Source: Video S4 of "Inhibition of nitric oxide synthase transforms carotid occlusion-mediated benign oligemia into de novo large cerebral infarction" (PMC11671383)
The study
The authors tie off one common carotid artery (UCAO), which alone lowers brain blood flow only moderately, in mice given a single intraperitoneal dose of the nitric oxide synthase inhibitor L-NAME, and test what happens to blood flow, vessels and brain tissue.

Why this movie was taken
It is part of the intravital two-photon microscopy of the cortex through a cranial window, in a live BALB/c mouse after L-NAME plus left UCAO. Red is Texas-red-Dextran, which fills the vessels; Rhodamine-6G labels platelets and leukocytes. White arrowheads mark a Y-shaped arteriole and the yellow arrowhead an adjacent arteriole; venules lie nearby. The opening label reads ~4 h 10 min after L-NAME + UCAO, with a clock starting at 0 s. Scale bar 100 µm. The file ends with post-mortem still images of the brain at 24 h: TTC-stained slices (viable tissue stains red) and autofluorescence imaging. The frame interval is not given.

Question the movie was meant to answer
How do the calibre of cortical arterioles and the blood flow in these vessels behave over time, about 4 h after treatment?

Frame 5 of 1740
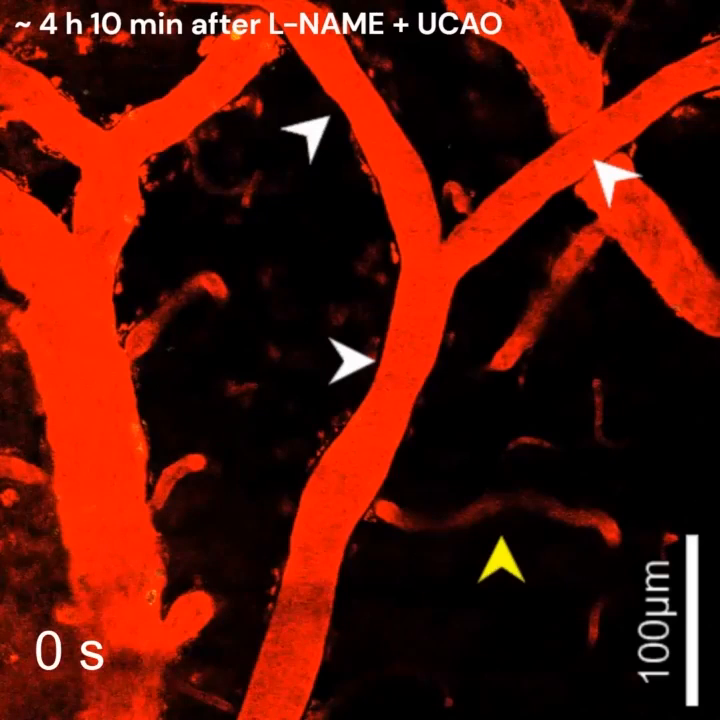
These are vessels at the surface of a living mouse cortex. The Y-shaped arteriole is a pial resistance vessel that feeds the tissue below, and the broad trunk beside it is a venule that drains it. Arteriolar calibre is set by a sleeve of smooth muscle. Endothelial nitric oxide normally relaxes this muscle through cGMP and also discourages platelets and leukocytes from sticking. After one carotid is tied, the circle of Willis and pial collaterals normally reroute blood while downstream arterioles dilate. L-NAME removes much of that dilator reserve, so the experiment asks whether arterioles can stay open when inflow pressure is already reduced.

At the start, about 4 h after treatment, the Y-shaped arteriole is open. Texas-red-dextran fills its trunk (about 33 µm wide below the fork) and both branches (about 26 µm) without a gap, and its walls are smooth, with no focal constriction. The adjacent arteriole is much thinner and dimmer, which could mean raised tone, but it may also lie partly out of focus. The venule is wide and filled. Small bright bodies along the vessel walls are probably perivascular cells holding dye, or Rhodamine-6G-labelled cells; no clot obstructs the large lumens. Filled lumens show patency, but one frame cannot show how fast blood is moving.

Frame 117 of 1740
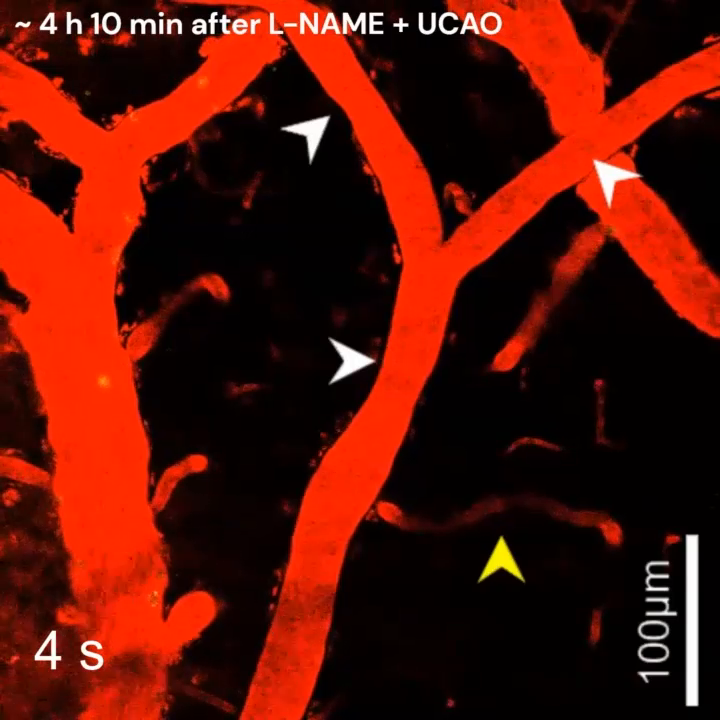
Blood is moving briskly through the cortical veins, and the arterioles hold their calibre over these 4 s. One very bright Rhodamine-6G-labelled cell, probably a leukocyte or small cell-platelet cluster, can be followed from a tributary, past the confluence and into the broad trunk, at about 50 µm/s in the tributary and 70-75 µm/s in the trunk. Convergence of tributaries with flow into the trunk supports its identity as a venule. That is well below the speed usual for free blood in pial venules, so the cell may be rolling along activated endothelium, or venous flow may already be slowed.

Other labelled cells do not travel. Two on the trunk wall just below the confluence, one in a tributary and one beside a lower side branch keep their places for the full 4 s while the bright cell passes, so some cells are already held on the venular wall.

In the venule near the Y and its side branch, dark patches shift from moment to moment, as expected of red cells excluding Texas-red-dextran. The Y-shaped arteriole keeps its width in the trunk and both branches, so tone is steady on this timescale. The thin adjacent arteriole stays filled, and its faint middle probably lies slightly out of focus.

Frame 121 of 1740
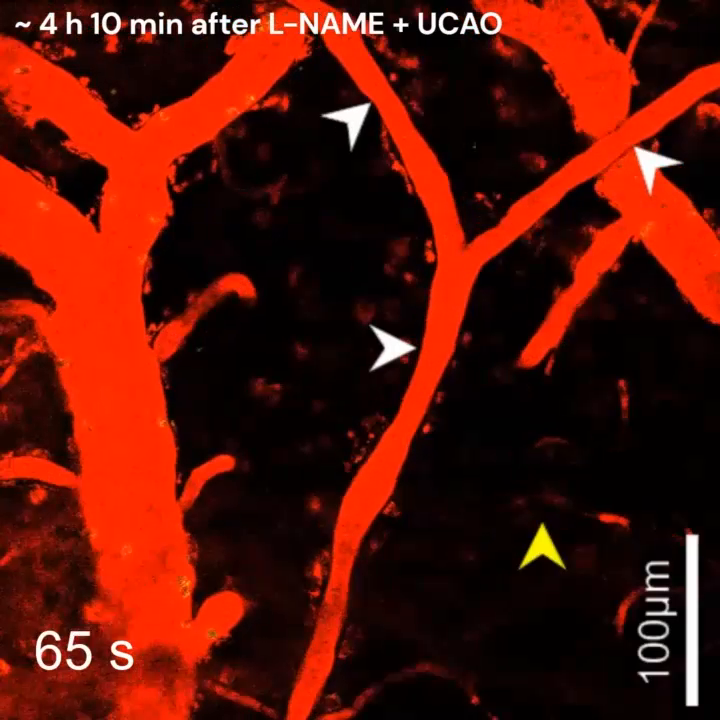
The Y-shaped arteriole has constricted strongly within about a minute. Its trunk falls from about 33 to 22 µm below the fork and to about 17 µm farther down, its lower stretch from about 33 to 14-15 µm, and both branches from about 26 to 16-17 µm. The venules keep their calibre, so this is probably active smooth-muscle contraction on the arterial side. A shift of tissue or focus contributes to other differences but would not readily narrow arterioles alone. The clock jumps from 4 to 65 s, so onset and direction of spread are unseen.

The adjacent arteriole has lost its signal except for a short distal piece; it may have closed, though focus could exaggerate this. With resistance scaling as about 1/r⁴, resistance would rise about five-fold just below the fork and more than twenty-fold in the lower stretch.

Such speed fits calcium-driven contraction unopposed by NO. One possible trigger is spreading depolarization; in other work, loss of NO deepens the constriction and low flow that accompany it (PMC3610342). Falling inflow pressure could also add passive narrowing. Dye still fills the Y, so it remains patent, but its flow is not measured here.

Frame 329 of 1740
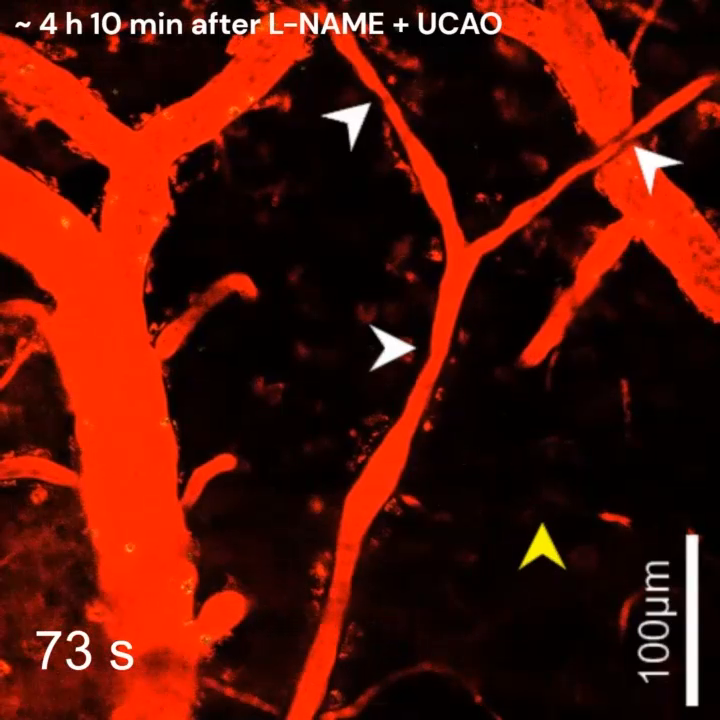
Smooth muscle along the Y-shaped arteriole is still contracting, and the blood draining the tissue slows markedly. Over 8 s the branch crossing the venule falls from about 16 to 7-12 µm, the other branch from about 17 to 9-10 µm, and the trunk from about 22 to 14 µm below the fork. The branches thin quickly during the first 4 s or so, then more slowly. The lower stretch, already narrow at 65 s, hardly changes, and a wider segment of about 22 µm persists above it. Contraction is therefore uneven and staggered, which suits a spreading front, perhaps a spreading depolarization, better than a uniform pressure drop. No marker here reports depolarization.

The venules keep their calibre, but red cells in them become visible as separate dark specks because they now move slowly. In one tributary of the large venule they fall from about 30 to 17 µm/s between 69 and 73 s, and in the other to about 5 µm/s. A labelled cell in the lowest tributary drifts in, then almost stops from about 66 s, probably because flow beside the wall has stalled, though brief adhesion could also hold it. The cells moved at 50-75 µm/s before the constriction, so falling arteriolar inflow is the likely reason.

The adjacent arteriole stays empty along its middle and only regains dye at its near end around 72-73 s.

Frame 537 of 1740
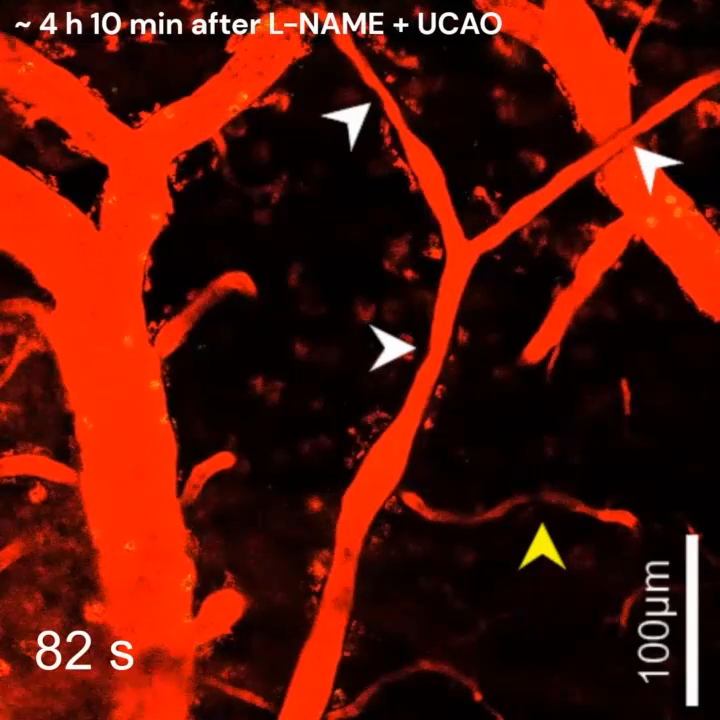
The arterioles begin to relax unevenly, and venous blood speeds up again with them. Smooth muscle in the lower stretch of the Y, the earliest segment seen tightly narrowed, starts to let go at about 75 s and widens from about 13 to 19-20 µm. The branch crossing the venule recovers from about 78 s, reaching 12-16 µm. The trunk near its arrowhead hardly changes, and the upper part of the other branch is still tightening, from about 10 to 8 µm.

The adjacent arteriole regains dye from both ends, then across its middle, and is a thin, nearly continuous thread by 82 s. This suggests that its earlier loss was reversible narrowing or collapse rather than a fixed clot.

Red cells in one tributary of the large venule crawl at about 12 µm/s at 74-76 s, then reach about 19 µm/s by 80 s and 40 µm/s by 82 s. The labelled cell that had almost stopped creeps at about 2 µm/s, then moves off at about 8-10 and finally some 30 µm/s. Recovery is not uniform: in the neighbouring tributary red cells halt and begin to drift backward, probably because outflow returns sooner next door and raises pressure at their junction. In the venule beneath the Y, red-cell specks speed up and then vanish by about 79 s, through faster flow, plasma poor in red cells, or both.

Relaxation this soon fits a transient contraction; its trigger remains unproven.

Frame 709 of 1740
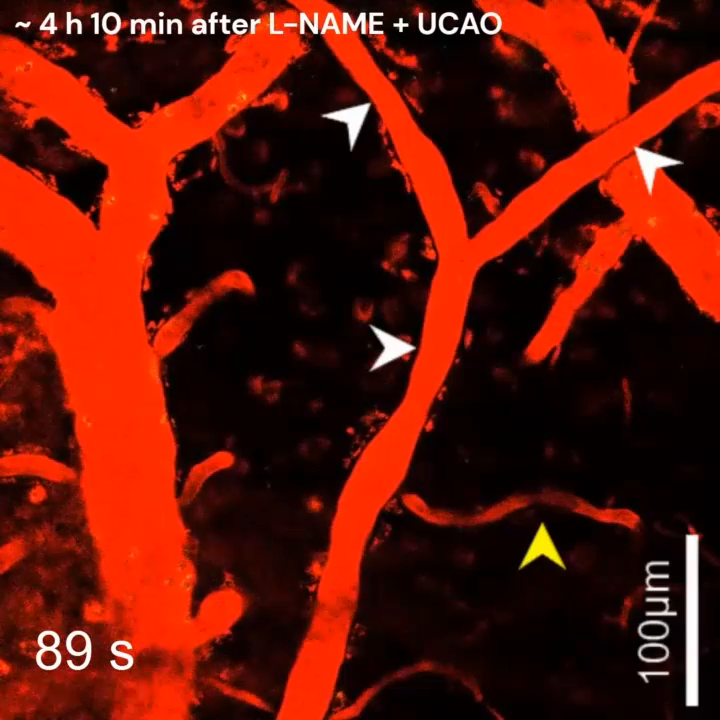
Smooth muscle is now relaxing along the whole Y-shaped arteriole, including the trunk and branch that had lagged. Over 7 s the trunk widens from about 14 to 24 µm below the fork, the branch crossing the venule from 12-16 to 20-22 µm, and the other branch from 8-10 to 17-19 µm. The rise is fastest at about 84-88 s. The lower stretch, which recovered first, gains less, so relaxation was staggered as contraction had been. The trunk is still well below its initial 33 µm or so.

With 1/r⁴ scaling, trunk resistance would fall more than five-fold. NO-independent dilators (adenosine, potassium, prostanoids) or returning pressure could drive this; none is measured here. The adjacent arteriole fills more continuously and thickens slightly, further evidence against a fixed clot.

In the tributary where red cells had been accelerating, their specks can no longer be followed after about 83 s, as expected once they move too far between images. Its neighbour is out of step: red cells there still drift backward, away from the confluence, at roughly 7-12 µm/s. Reopening of the arteriole therefore does not restore drainage everywhere at once, and unequal recovery of the tributaries' own upstream beds is a probable reason.

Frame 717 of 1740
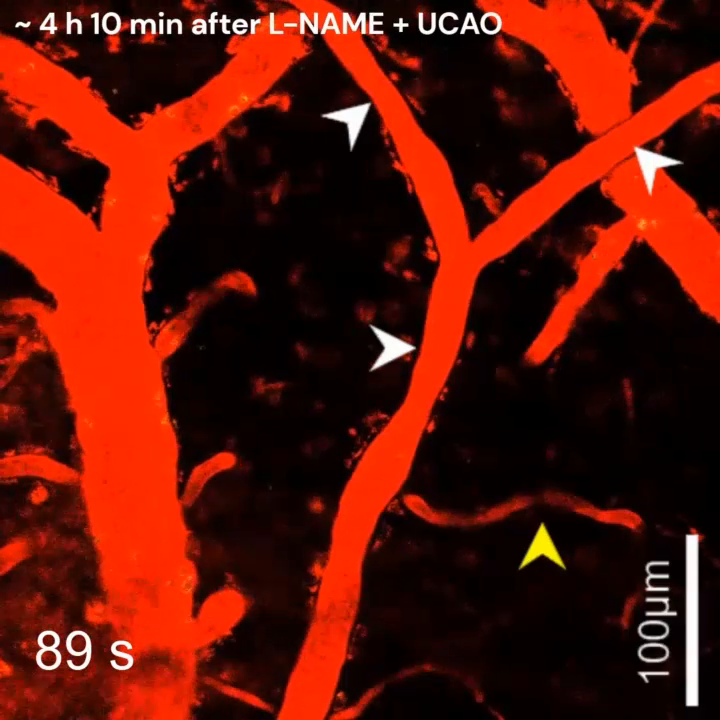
The arterioles hold the calibre they had just regained. Over less than a second, the Y-shaped arteriole stays at about 24 µm in the trunk below the fork, while the adjacent arteriole remains a continuous thin thread. Relaxation on the scale of micrometres per second would barely show in so short a time, so this does not tell us whether dilation has ended. Brief sideways shifts of the vessels together are probably tissue motion rather than a change in tone.

Two Rhodamine-6G-labelled bodies, probably leukocytes or platelets, lie close together where a tributary meets the venule beneath the Y, and they behave differently. One stays in place, as it has since the start of the constricted sequence, which fits a cell held on the endothelium. The other has just been carried out of the tributary at roughly 45 µm/s, so blood is flowing through that tributary.

The dim patch in the lower arteriole stays in place and has a counterpart in the neighbouring venule, so it is probably uneven focus or shading rather than slow red cells.

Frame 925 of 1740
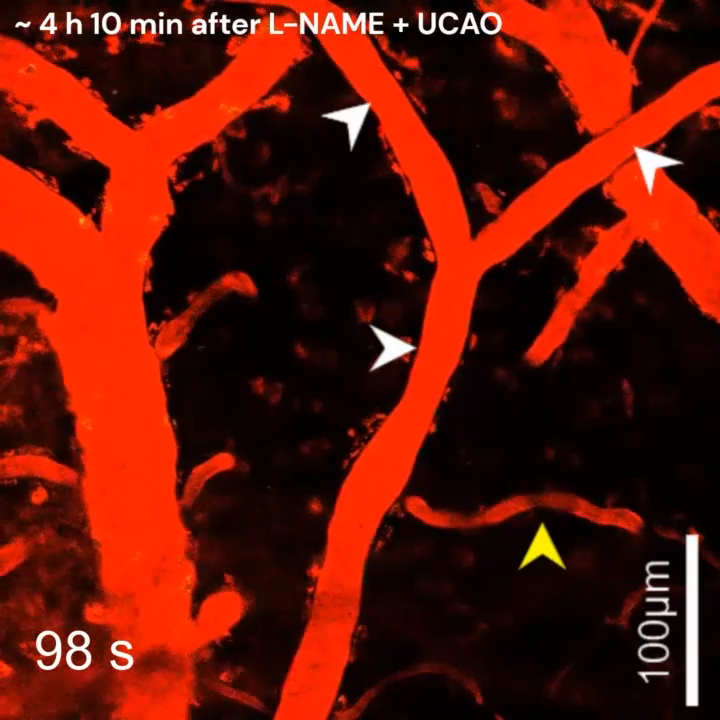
Smooth muscle along the Y-shaped arteriole keeps relaxing, but more slowly. Over 9 s the trunk widens from about 24 to 27 µm below the fork, the lower stretch from about 25 to 28 µm, and the branch crossing the venule from about 22 to 24 µm. The other branch, last to start relaxing, gains most, from about 18 to 24 µm. In the trunk the rate is only about a quarter of that just before. Dilation is tapering toward a plateau, as expected when contractile activation fades and wall tension balances pressure. With 1/r⁴ scaling, trunk resistance would fall by over a third, yet stay about twice its value at the initial 33 µm.

The adjacent arteriole fills more evenly and thickens to roughly 6-10 µm, so it is recovering alongside the Y. The venules hold their calibre, which keeps the change on the arterial side.

At the tributary's mouth, one Rhodamine-6G-labelled body holds its place throughout, while the one that had just come alongside is carried down the venule at about 35 µm/s. In a tributary of the large venule, a labelled body slips some 13-15 µm toward the confluence at about 93 s and stops again, as a leukocyte does when it detaches and is recaptured by the wall. In the arteriole, labelled signals appear only as momentary flashes, so none is seen to stay.

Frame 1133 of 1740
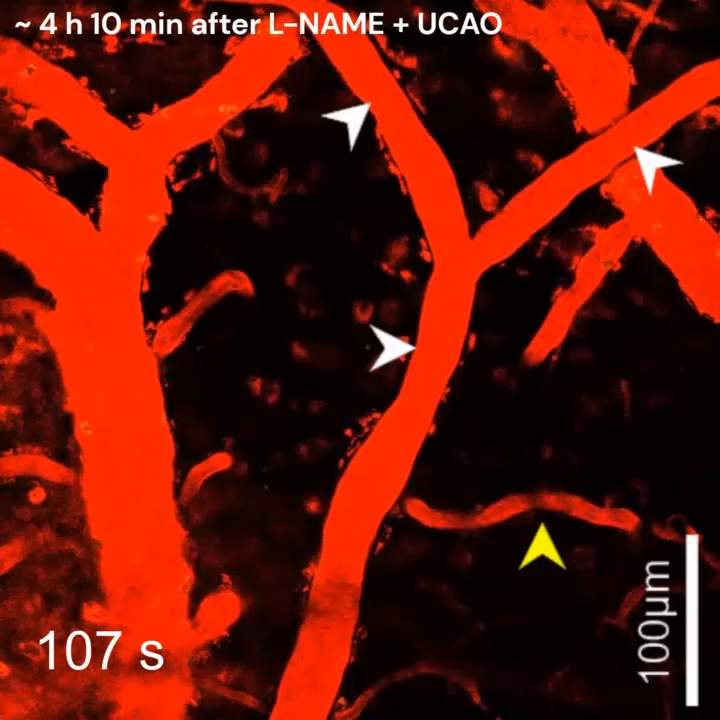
The Y-shaped arteriole is still relaxing, but most of the rebound is over. In 9 s its trunk widens by only about 2 µm, from about 27 to 29 µm below the fork, each branch gains roughly 1-2 µm, and the lower stretch gains about 2 µm, so the whole vessel is now opening gently. By 1/r⁴ scaling, trunk resistance falls by about a quarter more, yet stays about 1.6 times its starting value at 33 µm. Residual smooth-muscle tone without NO probably accounts for that remainder, though lower pressure could too.

Recovery has now taken over 30 s, longer than the roughly 10 s cycle of ordinary vasomotion in other work. That makes a discrete slow constriction-and-release more likely than vasomotion, with its trigger still unknown.

The adjacent arteriole stays continuous and widens slightly, and the venules hold their calibre. Labelled cells on the wall below the venous confluence remain where they were during the constriction, so returning flow has not swept them off. A faint capillary loop beside the confluence becomes clearer, which could be refilling or a slight focus change.

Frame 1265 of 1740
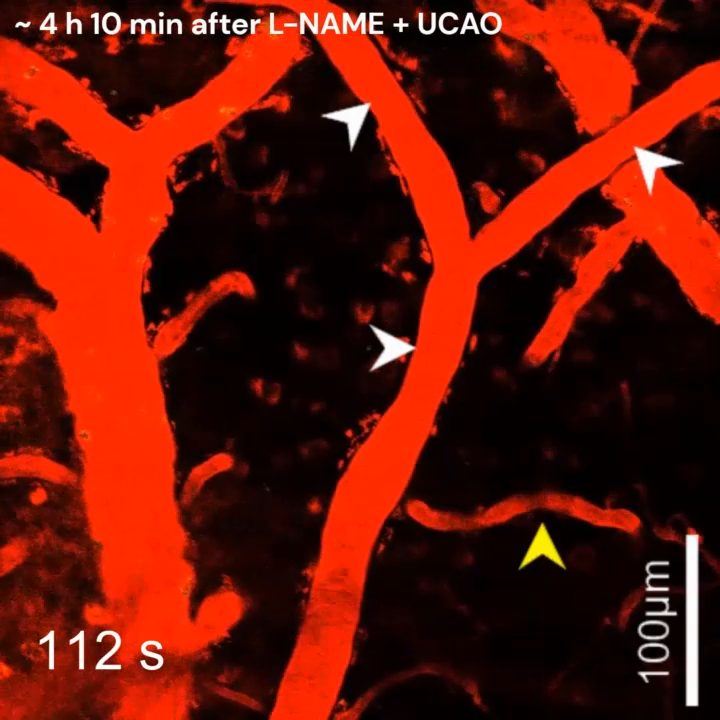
The Y-shaped arteriole has nearly reached a plateau. Over 5 s its trunk widens by only about 1 µm, to about 30 µm below the fork, and its branches gain no more than that, so smooth-muscle contraction and wall distension are probably close to balance. Calibre remains slightly below the initial 33 µm, which would leave resistance roughly 1.4 times higher by 1/r⁴ scaling. The adjacent arteriole stays continuously filled and about as wide as before, and the venules do not follow with any calibre change.

In the large venule, a small pair of Rhodamine-6G-labelled bodies near one wall creeps only about 4 µm downstream in 5 s, while neighbouring landmarks hold still. This pair had stayed in place through the constriction, so cells that were held are now slipping slowly as flow returns. Others, on the opposite wall below the confluence, have not moved in the 47 s since the constricted sequence began, which is firm adhesion by the usual criterion (over 20 s in pial venules, PMC8818753). Loss of NO could favour both, but this vessel alone cannot prove it.

The faint capillary loop dims again although the arterioles stay open, so its earlier brightening was probably focus rather than lasting refilling.

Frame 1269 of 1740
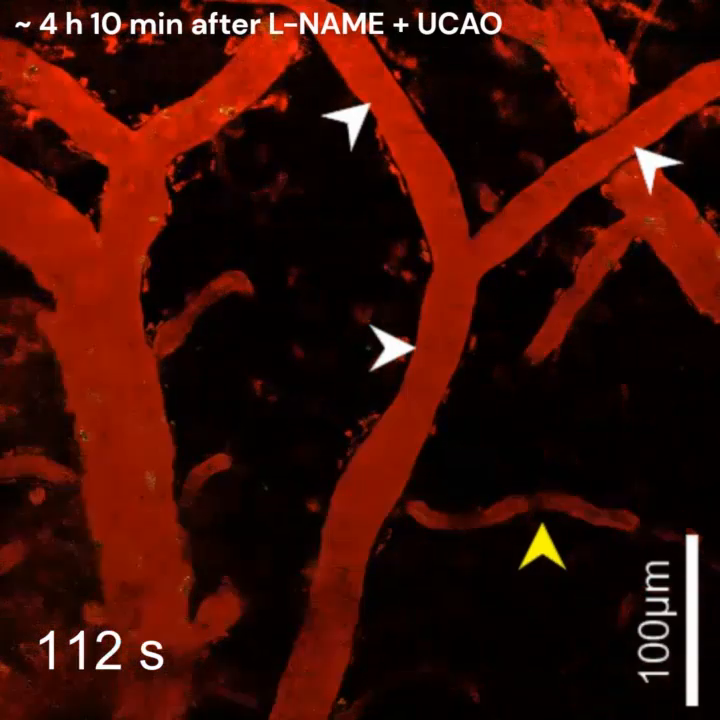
The arterioles keep the calibre they had regained, with no new constriction. The Y-shaped arteriole's trunk stays near 30 µm below the fork and its branches are unchanged, while the adjacent arteriole remains a continuous thread. Dextran signal falls together in arterioles, venules and perivascular cells within a few frames, with the clock still at 112 s. That points to a change in image brightness, not dye washout or loss of perfusion, which should follow the direction of flow. The thin arteriole's fainter middle is therefore not evidence of renewed closure.

With the dextran less saturated, small Rhodamine-6G-labelled bodies stand out better in the large venule and its tributaries, both within the lumen and along the wall. They are probably leukocytes or platelet clusters, and those on the wall below the confluence sit where labelled cells were already held, so their clearer appearance now does not show sudden recruitment. The pair near the opposite wall that was creeping has not measurably moved, as expected over so short a time.

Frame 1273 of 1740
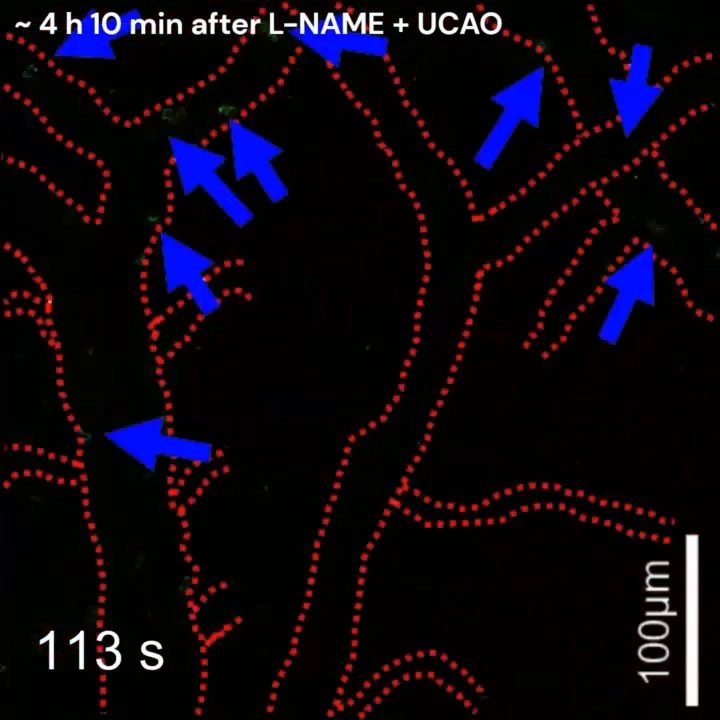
The venules carry the blood cells of interest here, while the arterioles look free of them. With the Texas-red-dextran signal now removed from display, and not lost from the blood, faint Rhodamine-6G-labelled leukocytes or platelets remain at the venous confluence, in its tributaries, along the large venule's wall and in the venules near the Y. No clear labelled body lies in the Y-shaped or adjacent arteriole, so this view gives no sign that platelet plugging caused their narrowing, although weakly labelled platelets could be missed.

This is the pattern seen after cerebral ischemia in other work, where leukocytes interacted with pial venules but not pial arterioles (PMC8818753). L-NAME increases leukocyte rolling and adhesion in skin venules, with selectins supporting the rolling (PMC3414823). Bodies on the wall below the confluence and in the tributaries lie where labelled cells have been held for at least 47 s, so these are firmly adherent rather than merely slow; the pair near the opposite wall had still been creeping.

Most bodies outside the vessel walls disappear with the dextran, which favours perivascular cells holding dye over Rhodamine-6G-labelled cells. The drawn outlines give no new measure of arteriolar calibre.

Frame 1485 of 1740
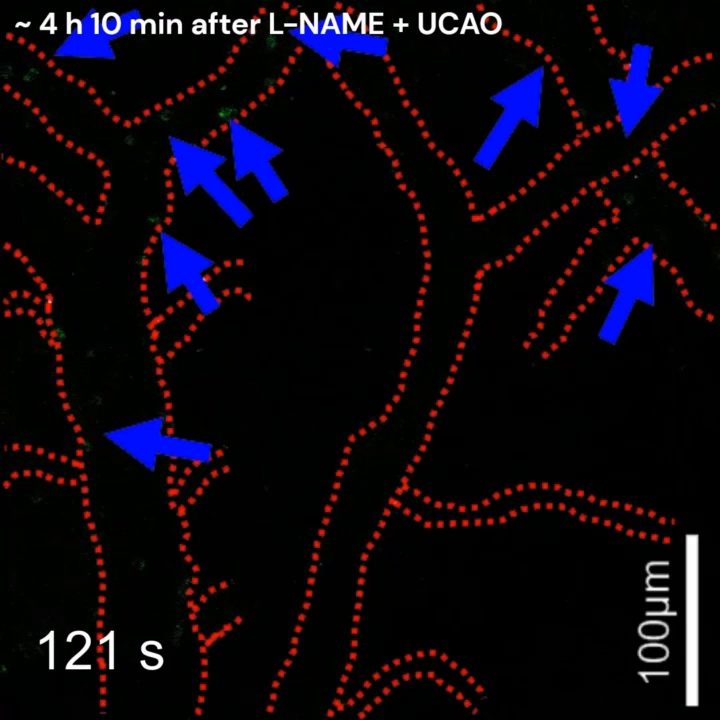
Rhodamine-6G-labelled cells stay attached to the venular wall while others pass them. Bodies in a tributary, along the large venule below the confluence and beside a lower side branch keep their positions over another 8 s, while fainter ones appear in the lumen at changing places from moment to moment, as expected of cells carried in flowing blood. The attached ones have now stayed for nearly a minute since the constricted sequence began, which meets the criterion of over 20 s used for adherent leukocytes in pial venules (PMC8818753).

The body near the opposite wall, which had been creeping at about 1 µm/s, slips a few micrometres more and then stays put from about 116 s, so it passes from slow rolling to arrest. The cells are probably leukocytes, alone or with platelets, held by selectins and integrins; lost NO could promote this. No untreated vessel is shown here, but companion recordings from the same study show almost no labelled cells on venules before treatment or at 1 h, and clear ones at 4 h.

The arterioles still show no clear labelled body, which again gives no support to platelet plugging. The fixed outlines cannot report their calibre.

